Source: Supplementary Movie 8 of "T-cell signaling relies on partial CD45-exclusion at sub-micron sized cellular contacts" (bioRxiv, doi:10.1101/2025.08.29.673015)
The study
The authors image human primary CD8+ T cells added to monolayers of U-2 OS osteosarcoma cells, with or without the integrin ligand ICAM-1 and with or without a TCR ligand, to study early contact and signalling.

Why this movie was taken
It is a whole-cell overview, by single-objective light-sheet microscopy (eSPIM), of many T cells on live U-2 OS cells that express ICAM-1 and present a bispecific TCR ligand (N-Med ImmTAC) at low density, about 1 per µm². Cyan: CD58-HaloTag (JF549) on the U-2 OS cells, replacing endogenous CD58 at wild-type level; the authors use its local accumulation as a marker of close contact. Magenta: anti-CD45 (SiR), a T-cell surface marker here. Top panel xy, bottom panel xz, both maximum-intensity projections. Frames are 10 s apart; the clock runs from 00:00 to 04:50 (min:s). Scale bar probably 10 µm, as in the companion movies (this caption is cut off).

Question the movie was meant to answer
How is CD58 distributed where T cells meet these target cells, and does it change over time?

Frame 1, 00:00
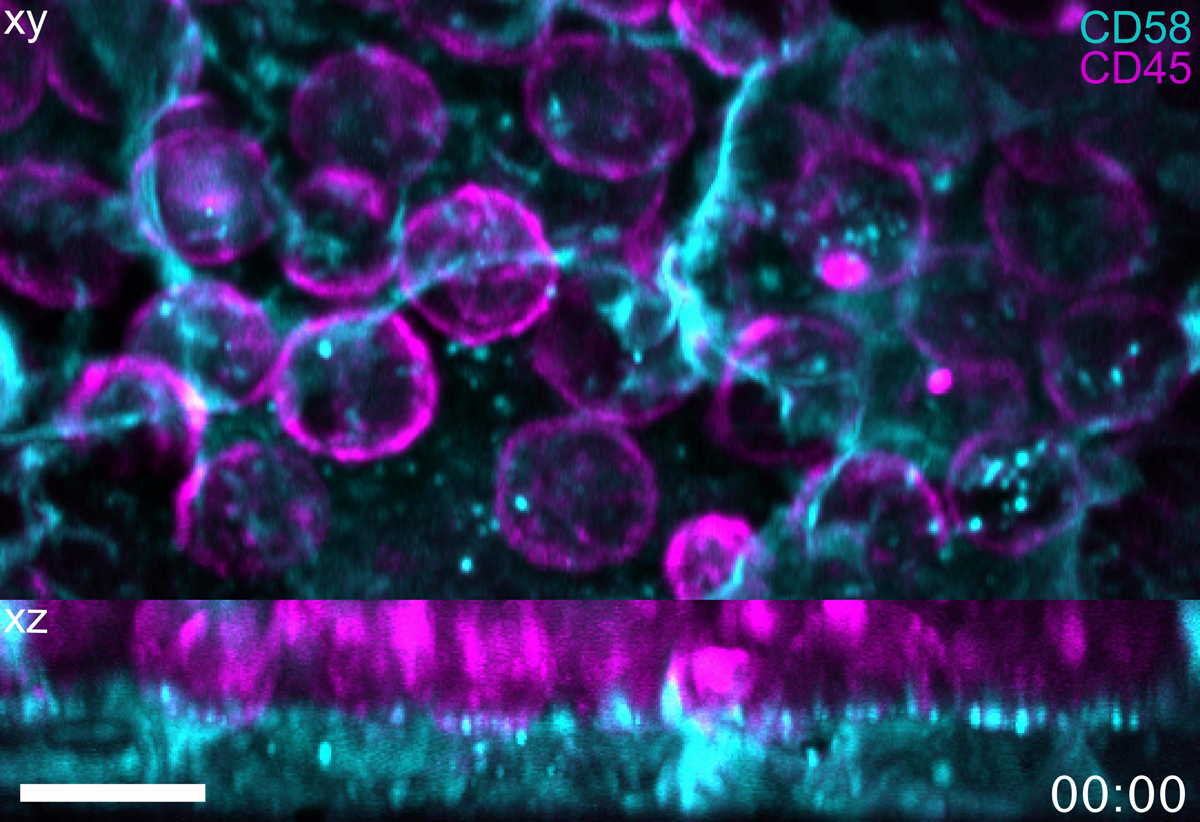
Human CD8+ T cells are resting on a living layer of U-2 OS tumour cells, and the question is how their two membranes come close enough for receptors to read each other. CD58 on the tumour cell binds CD2 on the T cell, and this small pair spans a gap of roughly 13-15 nm, about the reach of a TCR bound to its ligand. In other systems, such close contacts tend to exclude CD45, a bulky phosphatase that opposes TCR signalling. CD58 that binds CD2 becomes trapped, so its local accumulation marks close contact. ICAM-1 lets the integrin LFA-1 add adhesion, and the sparse ImmTAC supplies a TCR trigger.

Many T cells have already settled: their CD45-outlined bodies are mostly round, about 8 µm wide, and in side view they sit directly on the CD58-bearing layer. CD58 forms a row of discrete spots at that interface, and several T cells overlie separate puncta rather than one merged patch, most clearly two or three toward one side of the field. These are probably small close contacts, though deeper spots may be CD58 in vesicles. The long bright CD58 strands are more likely tumour-cell edges or folds. The projections cannot show whether CD45 is excluded at individual spots.

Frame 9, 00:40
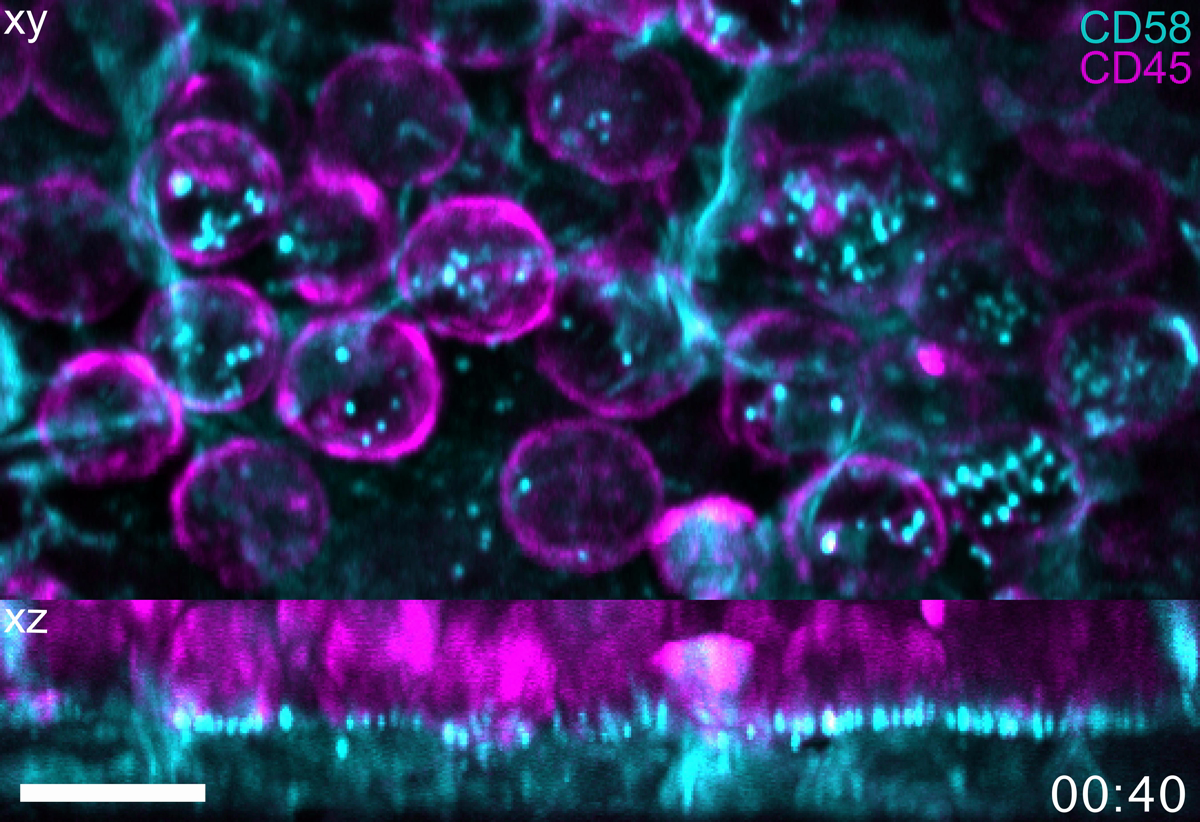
The T cells are rapidly multiplying their close contacts with the tumour layer, and each adds new small sites rather than widening one. Within 40 s, CD58 goes from a few spots to a dozen or more beneath several T cells, and the side view shows these lining up at the T cell-tumour boundary. That position weakens the vesicle explanation for the new spots, though a few deeper ones could still be vesicles.

The timing differs between cells. The T cell that began with the most spots keeps adding them across its footprint, while one on the opposite side has a spot or two until about 20 s, then gains a cluster. A few neighbours stay nearly bare, so contact probably depends on each cell's local engagement.

Probably microvilli-like protrusions push through the glycocalyx at many points, and CD2 captures CD58 diffusing in the tumour membrane. Spots arising within 10-20 s fit such local trapping better than new synthesis. Whether TCRs are signalling there is not visible.

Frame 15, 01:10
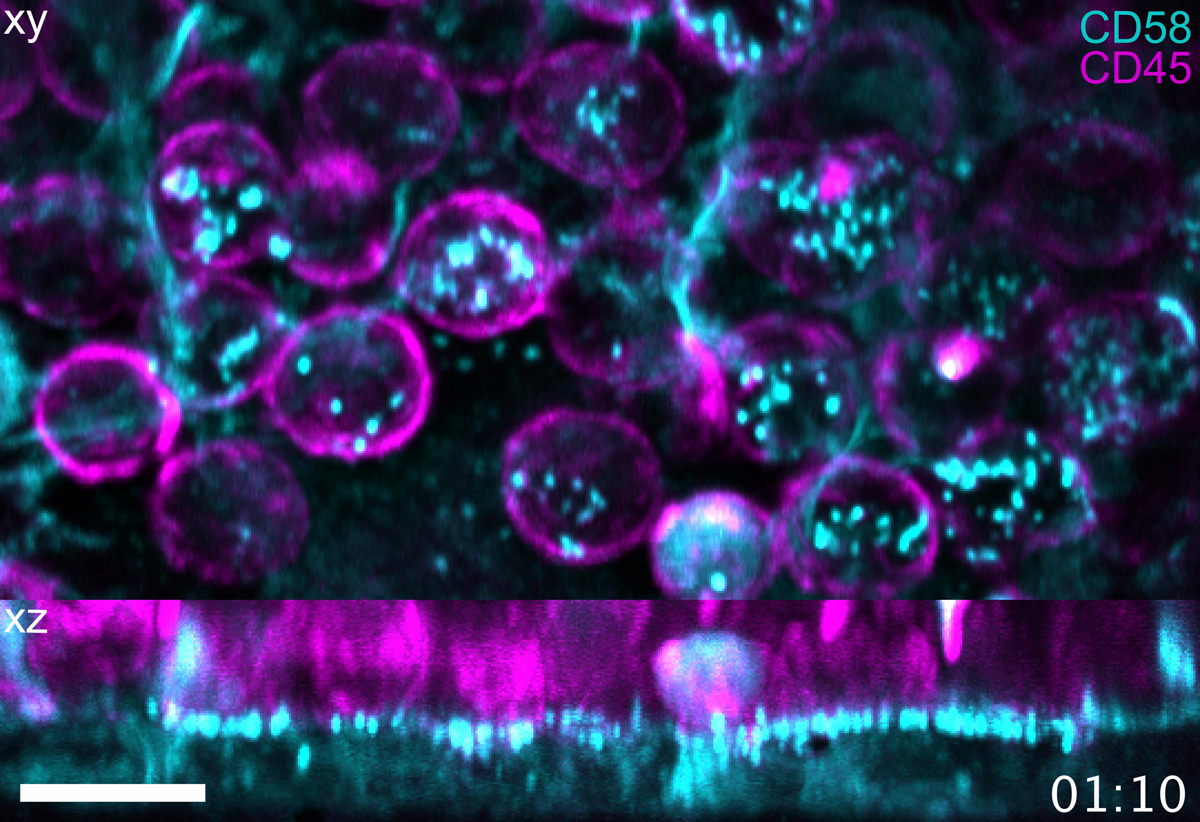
The T cells are now both recruiting new close contacts and consolidating old ones. Two T cells that had only a few CD58 spots at 00:40 catch up: one gains a small group by 01:00, and its neighbour goes from about three spots to around ten by 01:10. Delayed engagement thus looks like a matter of when each cell starts.

In T cells that engaged earlier, CD58 spots brighten and some become elongated patches or short chains, so my earlier contrast between adding sites and widening them no longer holds everywhere. Probably contacts grow as CD2 traps more diffusing CD58, and neighbours fuse or are drawn together by actin; 10 s sampling cannot separate these. Other T cells keep many fine, separate spots, and a few stay nearly bare.

The tumour surface moves too. From 00:50 a CD58-bearing sheet rises beside an engaged T cell, reaching about 5 µm above the contact plane by 01:10, in line with a bright strand in the top view. This supports reading such strands as tumour-cell edges or folds, standing up between T cells. A CD45-rich protrusion also fans out from 00:50 beside another tumour-cell edge. It may be a uropod or part of a moving T cell.

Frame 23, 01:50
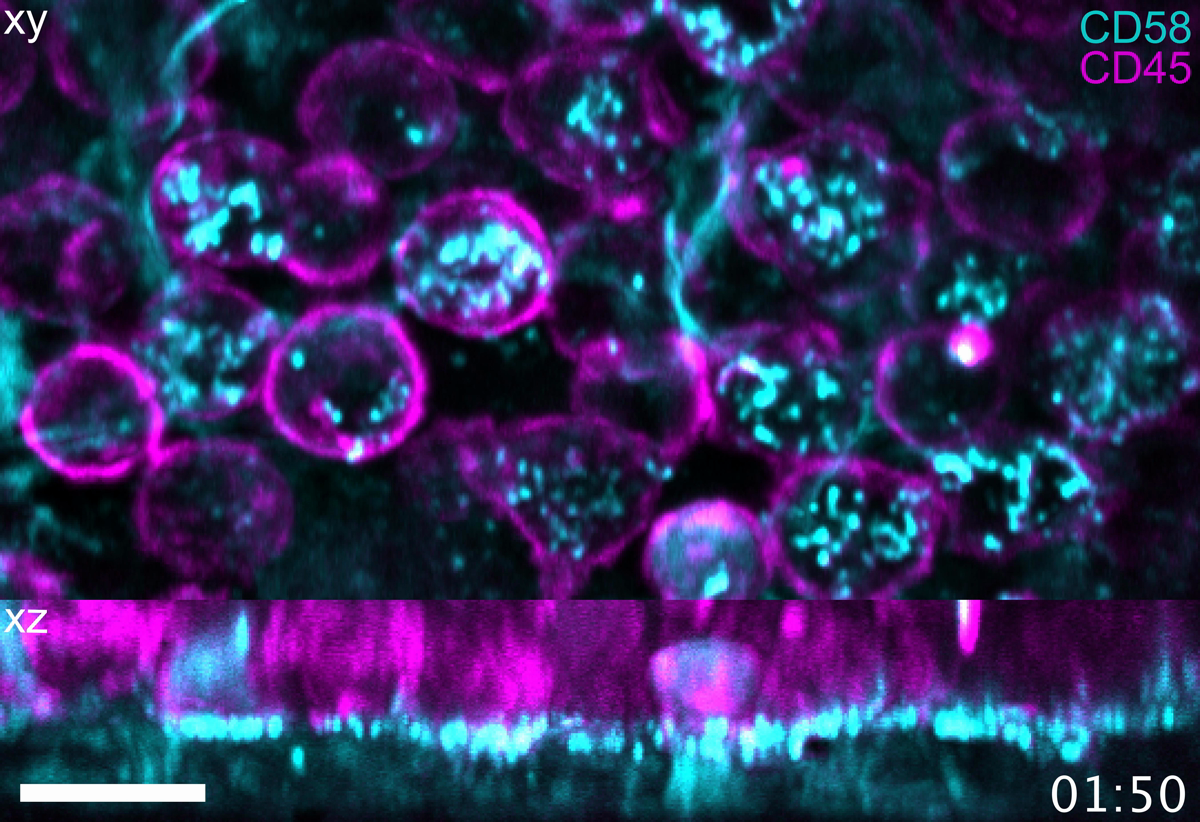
The T cells that engaged early are enlarging their contacts, and at least one is now changing shape to take in more tumour surface. That cell, round at 01:10 with about ten CD58 spots, becomes angular from 01:30. By 01:50 it is broad, with pointed extensions and nearly twenty fine spots, so spreading and new contacts go together. Probably actin-driven protrusion, promoted by LFA-1 and TCR signals as in other T cells, carries its membrane outward.

In the longest-engaged cells CD58 fills thicker, branching patches, while another T cell's spots change from a broad scatter to a denser central group. Inward actin flow could cause this, but so could preferential growth of central contacts.

Recruitment also continues: a nearly bare T cell gains faint peripheral spots from about 01:20 that are clear by 01:40, whereas a few others still have almost none. The CD45-rich protrusion now borders a T-cell outline that emerges beside it by 01:50, favouring a moving cell's edge, though a uropod remains possible.

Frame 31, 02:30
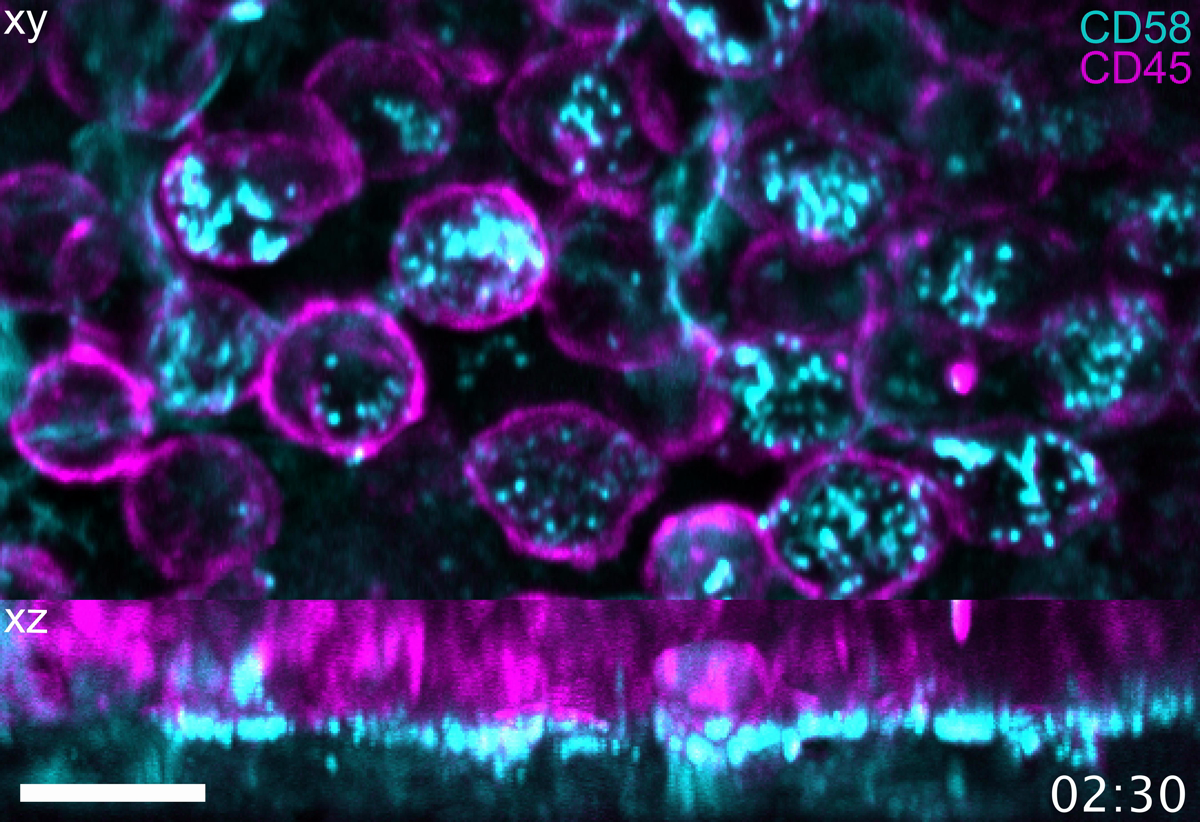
The T cells are holding and remodelling their CD58 contacts while some nearly bare cells shift around them. A CD45 outline with almost no CD58 spots emerges between two engaged T cells from 02:10, and the bare cell beside the tumour-cell edge fades as another outline fills in next to it, perhaps the same cell crawling on. A bare lobe also merges with the outline of a heavily engaged T cell, making a two-lobed envelope by 02:20 with CD58 patches under only one half; either a neighbour climbs over it or the cell extends a lobe. CD2-CD58 and LFA-1-ICAM-1 bonds probably help anchor engaged cells, but a round T cell with few spots holds its place just as well, so contact number alone does not separate stayers from movers.

The angular T cell withdraws its longest point by 02:10 and, by 02:30, the thin sheet beside it, ending as a blunt-cornered oval. Its earlier spreading was partly transient, though about twenty spots persist across the footprint. Elsewhere, one cluster grows from a few spots to a larger group, another disperses into a wider field, and one long-engaged cell's CD58 concentrates toward one side. Contacts therefore do not all converge centrally; local actin forces and uneven CD58 capture could both contribute.

The tall tumour-membrane sheet sinks to about 3-4 µm by 02:30.

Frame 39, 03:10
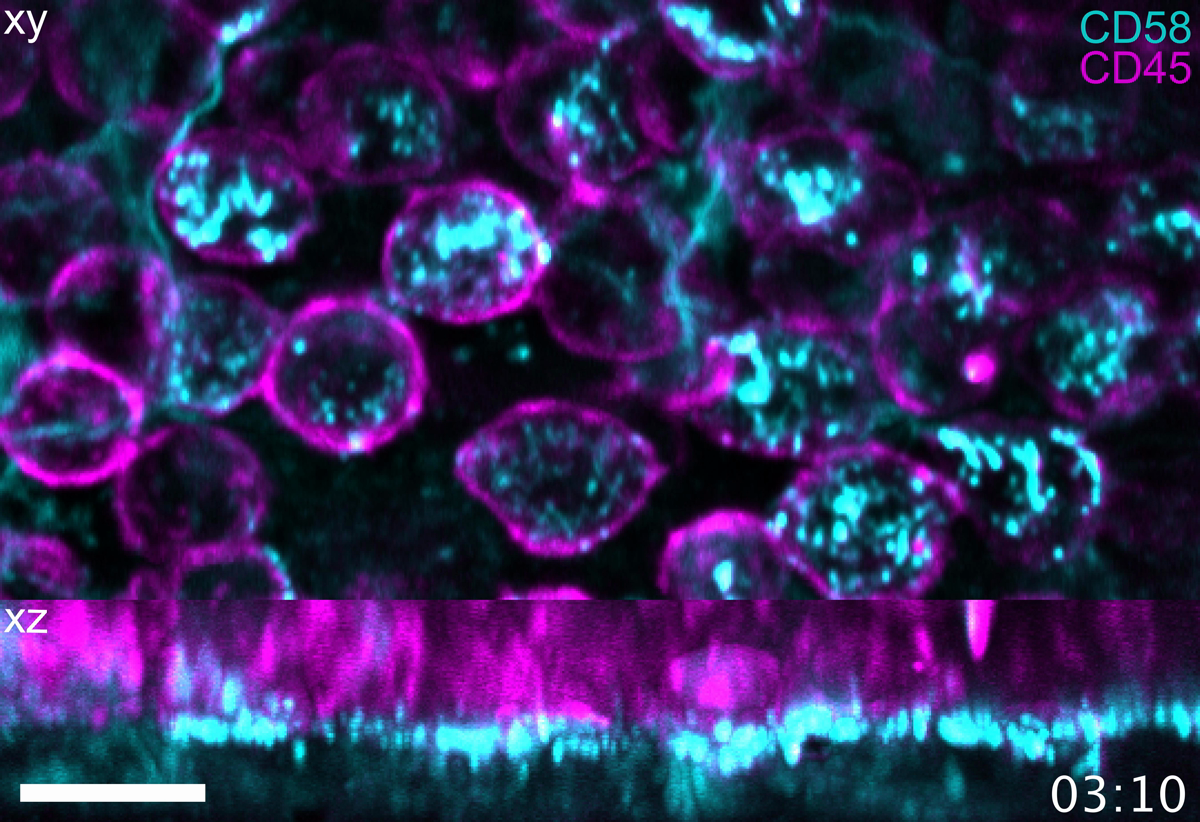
The T cells keep remodelling their contacts, which can now be seen to compact, link up or weaken depending on the cell. One T cell draws a broad CD58 cluster into a dense central patch, its neighbour tightens a loose group, and a third links separate patches into beaded strands, some along its edge. Inward actin flow could explain the first two; the strands suggest contacts also fuse or grow along membrane ridges.

Contacts can weaken without disappearing. The shape-changing cell becomes pointed again while it keeps about twenty spots that turn finer and dimmer, their contrast falling by roughly a third, mostly by 02:40. CD2-CD58 bonds probably turn over quickly, so accumulation fades as membranes separate. Tumour membrane away from T cells dims much less over these 40 s, so bleaching explains little of it. This qualifies my earlier link between spreading and gaining contacts. A round T cell with few spots meanwhile keeps both its place and its brighter spots.

A nearly bare T cell's outline fills in beside a tumour-cell edge from 02:50, so mobile cells still arrive. CD45 overlaps CD58 in one tightened cluster, but it follows the outline of a second, overlapping T cell, so it says little about exclusion at the contact.

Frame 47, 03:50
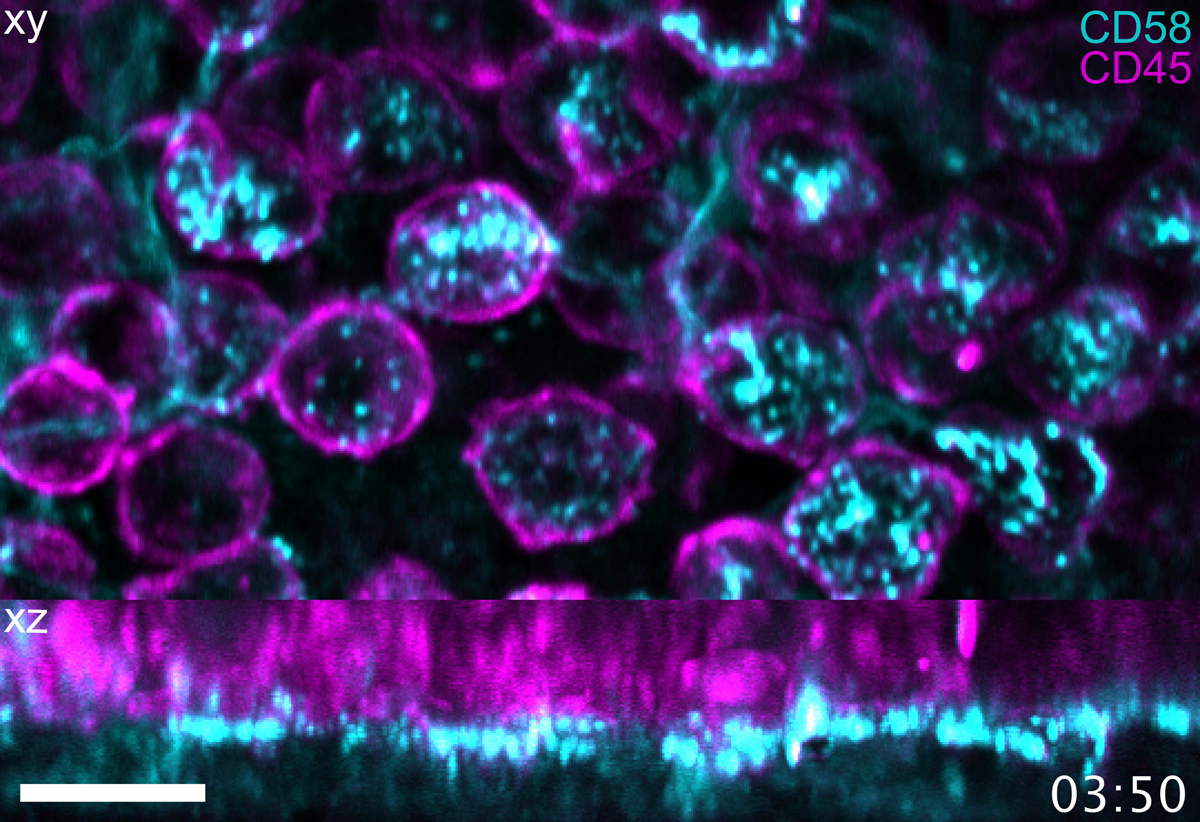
The T cells are keeping their contacts but redistributing them, and at one site tumour membrane is probably being raised into a T cell. In side view, a CD58 column rises by 03:20 and stands about 1.5 µm above the interface through 03:50. It lines up within about half a micrometre with the compact central patch of one T cell, so the two are probably the same structure. From 03:30 a bright CD45 spot coincides with it in top view, so both membranes may be folded together there rather than CD45 being cleared. Pulling by the T cell, perhaps early trogocytosis, could raise membrane there; so could a tumour-cell protrusion.

Compaction is not a fixed end state: another T cell's dense patch resolves into a row of separate spots, and a cluster farther along spreads out, while a further cell's spots join into branching patches. Actin forces and CD2-CD58 turnover probably vary within and between cells.

The shape-changing cell trades its two long points for several small corners. Beside the tumour-cell edge, the CD45-rich protrusion gathers into a knot by 03:30, then spreads and dims, as a small, nearly bare outline emerges nearby.

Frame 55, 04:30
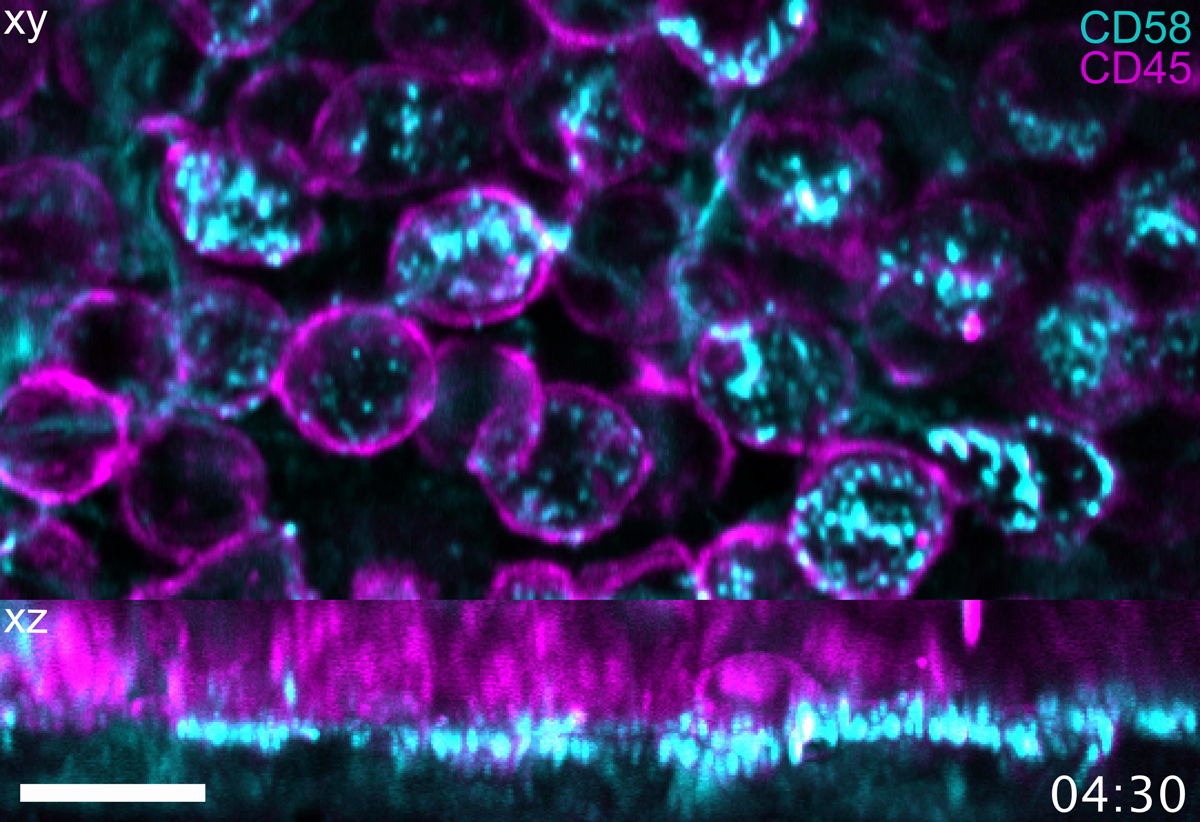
Several mobile T cells are pushing in among the engaged ones, still with little sign of close contact. Between 04:10 and 04:30, CD45 outlines almost free of CD58 spots fill in on both sides of the shape-changing cell, and one presses against or over its edge. That cell loses most of its corners and becomes smoother, though only slightly narrower, keeping its fine CD58 spots. Crowding may have prompted this, or its own protrusions may simply have retracted. A CD45-rich knot beside one newcomer could be its uropod.

Engaged cells continue to remodel. An angular T cell rounds up while its patches gather toward the centre by about 04:10, then separate into spots around a central streak. The compact patch in another cell keeps a bright core but loosens around it as the CD58 column shortens from about 1.5 µm to less than 0.5 µm. This favours reversible pulling or protrusion: no detached CD58 fragment is visible, so my trogocytosis suggestion is weakened, though not excluded.

Contacts can also fade in a cell that does not move. The round T cell with few CD58 spots stays in place, but its brighter spots lose about a third of their contrast, mostly by 04:10. Reversible CD2-CD58 binding under changing forces could explain these changes.

